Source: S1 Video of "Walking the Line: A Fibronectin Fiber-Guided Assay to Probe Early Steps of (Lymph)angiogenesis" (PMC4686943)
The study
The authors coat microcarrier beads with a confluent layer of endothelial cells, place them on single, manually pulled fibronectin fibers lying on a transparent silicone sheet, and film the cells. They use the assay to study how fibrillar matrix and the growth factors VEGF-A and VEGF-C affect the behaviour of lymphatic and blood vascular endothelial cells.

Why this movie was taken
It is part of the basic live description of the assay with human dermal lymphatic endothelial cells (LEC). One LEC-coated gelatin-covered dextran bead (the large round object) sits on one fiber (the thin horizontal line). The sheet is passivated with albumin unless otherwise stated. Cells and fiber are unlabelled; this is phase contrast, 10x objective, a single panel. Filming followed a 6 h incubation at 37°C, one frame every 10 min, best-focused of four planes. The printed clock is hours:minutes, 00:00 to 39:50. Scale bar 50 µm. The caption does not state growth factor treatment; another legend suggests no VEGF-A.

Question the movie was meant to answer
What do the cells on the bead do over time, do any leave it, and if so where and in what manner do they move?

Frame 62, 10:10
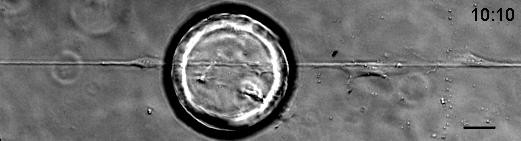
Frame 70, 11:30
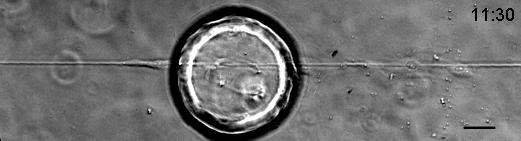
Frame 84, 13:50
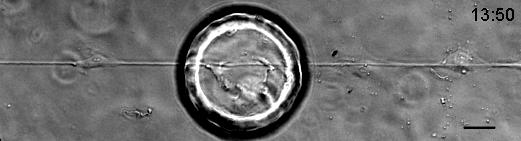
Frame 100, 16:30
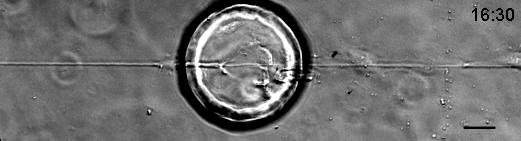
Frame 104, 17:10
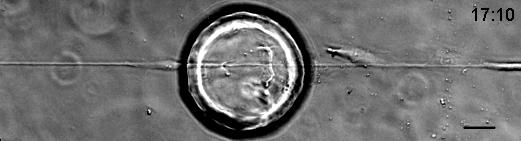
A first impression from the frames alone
Successive out-and-back excursions on the left reach farther each time. Seen: the first body excursion turns at about 105 µm (09:00), the second at nearly 150 µm (13:30), and the third passes 250 µm (30:40 to 34:20) before a probable return by 39:30. Background does not predict growing turning distances. Known from other work: some cells on adhesive lines deposit a matrix footprint, tend to reverse at its border, and extend it slightly each pass, so oscillations grow. Inference: an LEC may condition the fibronectin fiber this way and carry a spatial memory of where it has been. Alternatives: chance with only three excursions, a weakening tether to the coat, or different cells each time. The third trip also has a partial inward reversal (after 23:20, to about 120 µm), which is less regular than a simple growing oscillation.

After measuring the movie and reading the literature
One cell's trips lengthen; memory not shown
In one movie, one lymphatic vessel cell walks out along a protein fiber and back four times as counted by its turns, going farther each time, but a simulated walker without memory does so in about one in five comparable runs, so whether the cell remembers its path cannot be told.

The tests that would establish spatial memory cannot be run here: no matrix deposit is labelled, no fiber was walked on beforehand by other cells, and only one track has several trips. What follows concerns one left-arm track on one bead.

The observation holds. A lone lymphatic endothelial cell leaves the bead and comes back, and its four clear outward turns lie at 105, 143, 186 and at least 273 µm from the bead. The order survives correction for the drifting bead: 114, 136, 165 and 258 µm from a fixed point. A small sally at 05:10 fits too. The body stays visible between trips 1 and 2 and is nearly hidden for a few frames between trips 2 and 3, so one cell is likely, not proven. The first reader's third trip is really two outward peaks joined by an inward run that stopped at 113 µm.

Does this need memory? A simulated walker with this cell's step size and persistence, and none, gives four rising peaks in 19-21% of runs with at least four peaks, and three in 37-39%. Simulated walkers that often turn at the edge of visited ground give four in 47-62%. The ordering therefore leans modestly towards memory, but one track chosen after viewing cannot separate the two.

Other measurements are split. Two of three long stays lie at or near the farthest point reached so far, and the cell slowed on crossing its record on trip 2, as memory would predict. The third stay and the turn at 113 µm lie inside visited ground, trip 3 went up to 100 µm past the old limit, and outward steps were not slower on new ground. Edge time is unremarkable for a walker without memory.

None of five other movies shows a growing series, but none has three completed trips by a lone cell.

The source paper shows this cell as its example of single outgrowth and reports frequent direction changes. Its track and pair figures and the supplements viewed do not plot turning distances. The nearest result opened is growing oscillation of MDCK cells on fibronectin lines, with footprints shown directly; RPE1 cells there oscillate without growth. What remains new is a single descriptive example in a lymphatic endothelial cell. Turning distances from the authors' full track set, and fibers walked on beforehand, would decide.

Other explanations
1. Footprint or spatial memory, about 28%.
For: 4 of 4 rising turns, with the modest likelihood gain above. Each outward turn came after passing the previous record. The stays at 21:00-23:10 (mean 163, record 159-165 µm) and 27:00-29:30 (mean 164, record 165-177 µm) are at or near the edge. On trip 2 the cell slowed on crossing its record, 114 to 5 µm/h. Known in MDCK.
Against: the stay at 35:30-38:00 (mean 176, record 258 µm) and the inner turn at 113 µm lie inside visited ground. Trip 3 passed the old record at 72 then 40 µm/h and went up to 100 µm beyond within 10 h. Outward steps were not slower on new ground (54 µm/h, n=27) than on visited (34 µm/h, n=55), a comparison biased by how records arise. Trip length over duration falls (roughly 40, 32, 12 µm/h), unlike MDCK. My two simple edge-turning models reach the cell's edge time in only about 5% of runs, but that depends on the model.
2. Loosening ties to the coat, or rising motility with time, about 10%. For: bead contact between early trips. Against: the cell is visibly clear of the bead on its trips and finally returns. Not tested.
3. Different cells on successive trips, about 5%. For: near-occlusion at frames 97-100. Against: continuity at frames 61-76.
4. Artefact of drift or crop, under 2%: order unchanged in fixed coordinates.

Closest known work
PMC8257581 (opened, matched passages): isolated MDCK cells on printed 1D fibronectin lines oscillate with amplitude and period growing, at roughly constant ratio, turning at edges of visited ground; conditioned lines and fibronectin/laminin stain support footprints. Same: lone cell, 1D fibronectin, widening trips. Different: epithelial, printed lines, no bead, many cells, direct tests. RPE1 cells there oscillate without noticeable growth.
PMC4686943 (source, opened by passages): LEC reversals reported, growth not.
Left as new: one descriptive example in a primary LEC on a pulled fiber; no new mechanism. Search hits for endothelial versions were judged by title and opening only.

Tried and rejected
In my first version I wrote that the long stays lie inside visited ground; a check shows two of three lie at or near the edge, so that argument is withdrawn. Automatic leading-tip detection failed (most frames no tip), so whether the front turned at a footprint border is untested. Centroid tracking was guided by hand-read positions, error about 5 px (8 µm). Drift and repeated frames were checked and rejected as causes. The S6 automatic tracker was noisy; S6 is judged from frames and kymograph. The main right arm holds a connected group and is no lone-cell control. S2 Table gave no readable data.

